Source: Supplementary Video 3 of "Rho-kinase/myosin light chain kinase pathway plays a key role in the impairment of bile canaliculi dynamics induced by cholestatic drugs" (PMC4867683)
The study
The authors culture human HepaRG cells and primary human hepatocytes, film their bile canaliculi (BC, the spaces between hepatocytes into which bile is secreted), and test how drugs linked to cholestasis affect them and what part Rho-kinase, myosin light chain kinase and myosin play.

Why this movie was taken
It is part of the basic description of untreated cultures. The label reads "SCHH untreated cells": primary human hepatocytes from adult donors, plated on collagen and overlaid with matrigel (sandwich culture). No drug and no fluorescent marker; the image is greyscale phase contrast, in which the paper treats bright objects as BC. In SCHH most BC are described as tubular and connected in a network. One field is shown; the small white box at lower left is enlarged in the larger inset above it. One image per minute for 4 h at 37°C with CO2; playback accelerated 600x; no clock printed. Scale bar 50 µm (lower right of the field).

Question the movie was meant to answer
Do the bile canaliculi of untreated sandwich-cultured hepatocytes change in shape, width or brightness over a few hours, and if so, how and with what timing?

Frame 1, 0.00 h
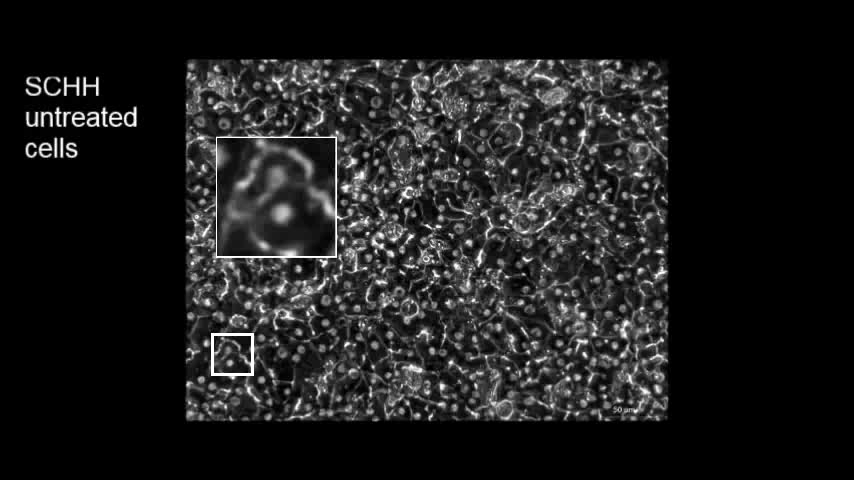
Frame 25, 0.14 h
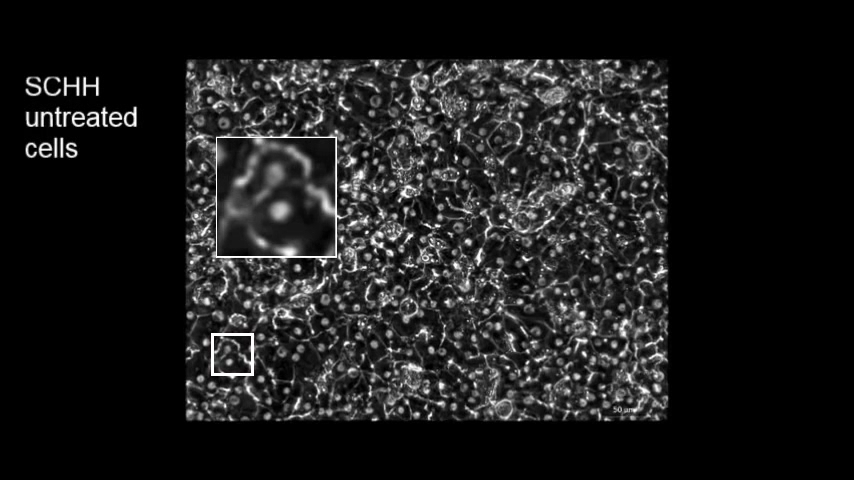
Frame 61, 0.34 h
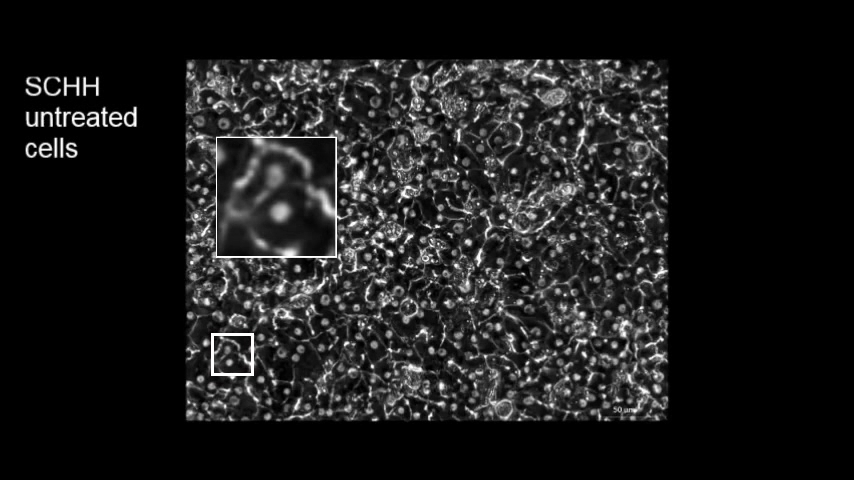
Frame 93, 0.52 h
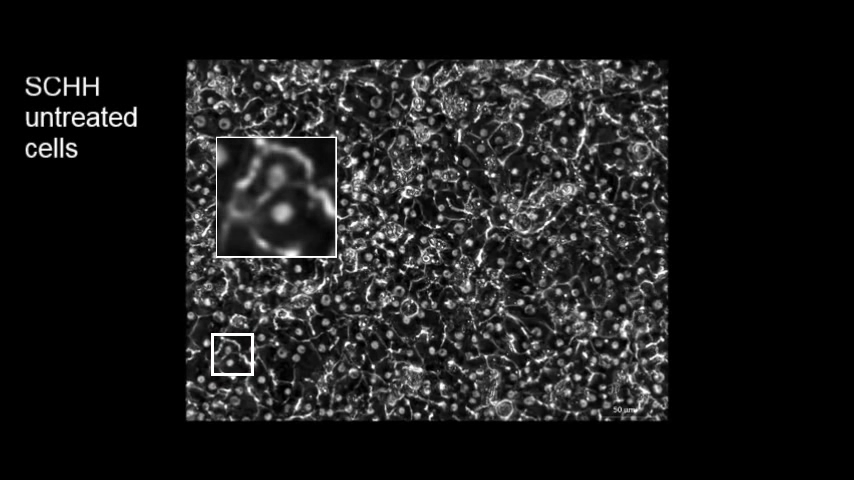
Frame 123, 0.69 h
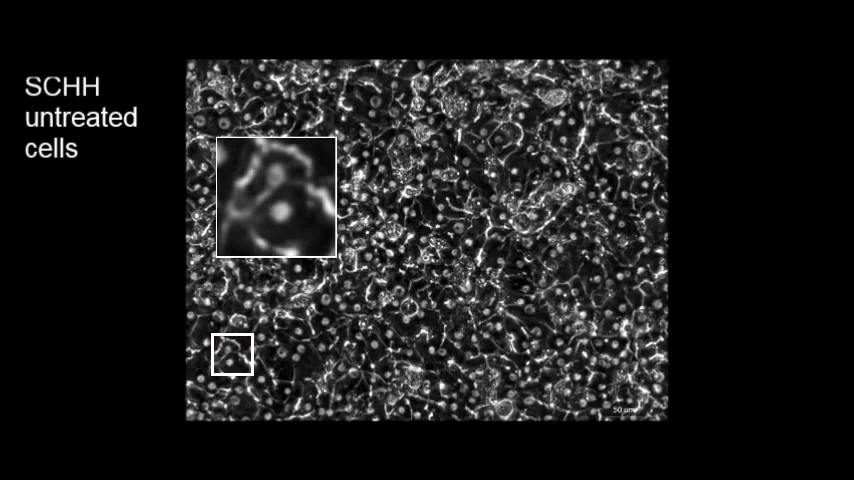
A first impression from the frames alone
Lumens load slowly and unload quickly: a sawtooth rather than a symmetric pulsation. Seen in frames and notes: several lumens (beaded tube near 0.4 h, pocket near 1.0 h, short lumen near 2.05 h, cluster near 2.8 h, wide lumen near 2.9 h, short lumen near 3.55 h) lose brightness within about 5-15 minutes, whereas filling takes about an hour or more. The summary counted about three times more fast losses than fast gains. Two lumens repeated their narrowing. Inference: a threshold process such as stretch-triggered contraction, a valve opening, or a pressure-limited tight-junction leak fits better than a steady oscillator. A threshold makes a testable prediction: each lumen should empty at a similar fullness, with an interval set by its filling rate.

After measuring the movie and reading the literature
Bile canaliculi fill slowly, some empty abruptly
In one film of untreated human liver cells, 8 of 35 complete dimmings of bright bile spaces took 16 minutes or less, whereas none of 30 complete brightenings did; what causes the dimming was not tested.

Liver cells secrete bile into narrow shared spaces that look bright in phase contrast. The first reader proposed that these spaces fill slowly and empty quickly, and that a fullness threshold sets off the emptying.

The tests that went against this come first. A measure of lumen area did not show the asymmetry clearly (54 sites with a large fast loss, 45 with a gain, of 174). The average site is nearly symmetrical (125 of 235 favour loss). The two direct tests of a threshold, repeatable peaks and intervals set by filling rate, both failed in nine repeat emptyings, though five of the nine begin near the start of the film and four hours is short. My comparison with steady bright objects was circular and is withdrawn.

What remains is a bias in large brightness changes. The film refreshes about every four minutes. The strongest sudden gains are debris drifting through for one picture. With those filtered out, changes above 45 grey levels number 18 losses and no gains over 8 minutes, and 33 and 4 over 16 minutes, but are balanced over an hour. Swings seen from end to end take a median 85 minutes up and 37 minutes down; 0 of 30 rises and 8 of 35 falls finish within 16 minutes. Abrupt dimming is therefore a minority behaviour in the part of the field measured. Drift is below one pixel and distant losses are not synchronous, which speaks against a whole-field focus change.

The bias is weaker in conventionally cultured primary hepatocytes (6 of 75 fast falls, 1 of 130 fast rises), absent in untreated HepaRG, about balanced under chlorpromazine and reversed under fasudil. There is one field of each.

The cause is untested. Nearly half the losses (30 of 66) began below a level the site had already reached, which does not favour one fixed threshold; a short median stay of 12 minutes near the pre-drop level, and correlated peaks in the conventional culture, lean the other way. Surrounding rings did not brighten on average, so transfer next door is not seen. Contraction, distant drainage, leak and movement out of focus all remain open.

The source paper describes cycles without detectable spikes in sandwich culture. Its Figure 5C plots a sawtooth for one lumen in conventional culture, and 5D a slower asymmetric curve for sandwich culture. Swelling and collapsing is known in mouse hepatocytes. What is added is a count, in brightness only: a quantified case of a known behaviour.

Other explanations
(1) Common fullness threshold (first reader), about 0.1. Tests needed: repeatable peaks, and interval set by filling rate. Both run, both failed in SCHH: 9 repeat pairs, peak rho -0.28 (p 0.46), median mismatch 37% of range; interval vs slope rho 0.02 (p 0.97). Weak test: 5 of the 9 first losses lie within 0.2 h of the start. 30 of 66 losses began below a level reached earlier. In its favour: hazard rises from 0 to 0.66 per h with fullness (partly built in, an empty lumen cannot lose more); median time within 10% of the pre-drop level is only 12 min, although a quarter stayed 52 min or more; CCHH peaks correlate (rho 0.43, p 0.002, 52 pairs), which fixed site brightness could produce; CCHH interval vs slope rho 0.12 (p 0.40).
(2) Lumen moving out of the focal plane or changing shape without losing volume, about 0.25; not excluded, and the area result leaves room for it.
(3) Whole-field focus, drift or compression artefact, about 0.07: drift <1 px, and losses 80-150 px apart are not synchronous (0.097 vs 0.101 expected). My static control is circular and does not help.
(4) Debris, about 0.03 after filtering.
(5) Transfer into adjoining lumens: not seen (surrounding ring gained in 17 of 64 SCHH events, 111 of 233 CCHH events). Drainage further away or leak untested.

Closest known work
Nearest, opened: PMC4867683 (source), Figure 5C: same slow-rise/abrupt-fall shape in one CCHH lumen. Left as new: counts over one SCHH and one CCHH field, and abrupt losses in SCHH, where 5D is coarsely sampled.
PMC4743477 (opened): describes Reif et al. 2015, 'repetitive swelling and collapsing' of mouse hepatocyte canaliculi for about 30 h after plating; no rise/fall times in the passages read. Original not found in the search.
PMC8272035 (opened): untreated HepaRG canaliculi show 'gradual repetition of constriction and dilation'; in line with no asymmetry in HepaRG here.
PMC9930133 (opened): injected canaliculi dilate ~20% before blebbing; cites Gupta 2020 for autonomous contraction via calcium release, which was not opened.
PMC6003502 (Physics of lumen growth): could not be opened, so novelty against it is untested.
PMC8664257 (Hydra inflation/deflation cycles): opening of abstract only.

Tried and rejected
Raw counts without debris filter: loss/gain event ratio 0.85-1.75, inflated gains from debris. Site-by-site extremes: nearly equal. Connected-area measure: no clear asymmetry, noisy. Threshold tests: no relation in SCHH. Ring gain as sign of local transfer: none on average. Hazard vs fullness: partly built in, not used as support. Static bright sites: circular by selection, withdrawn as a control. Time-reversal or fluorescent checks of volume: not possible with this film. One script failed on syntax.

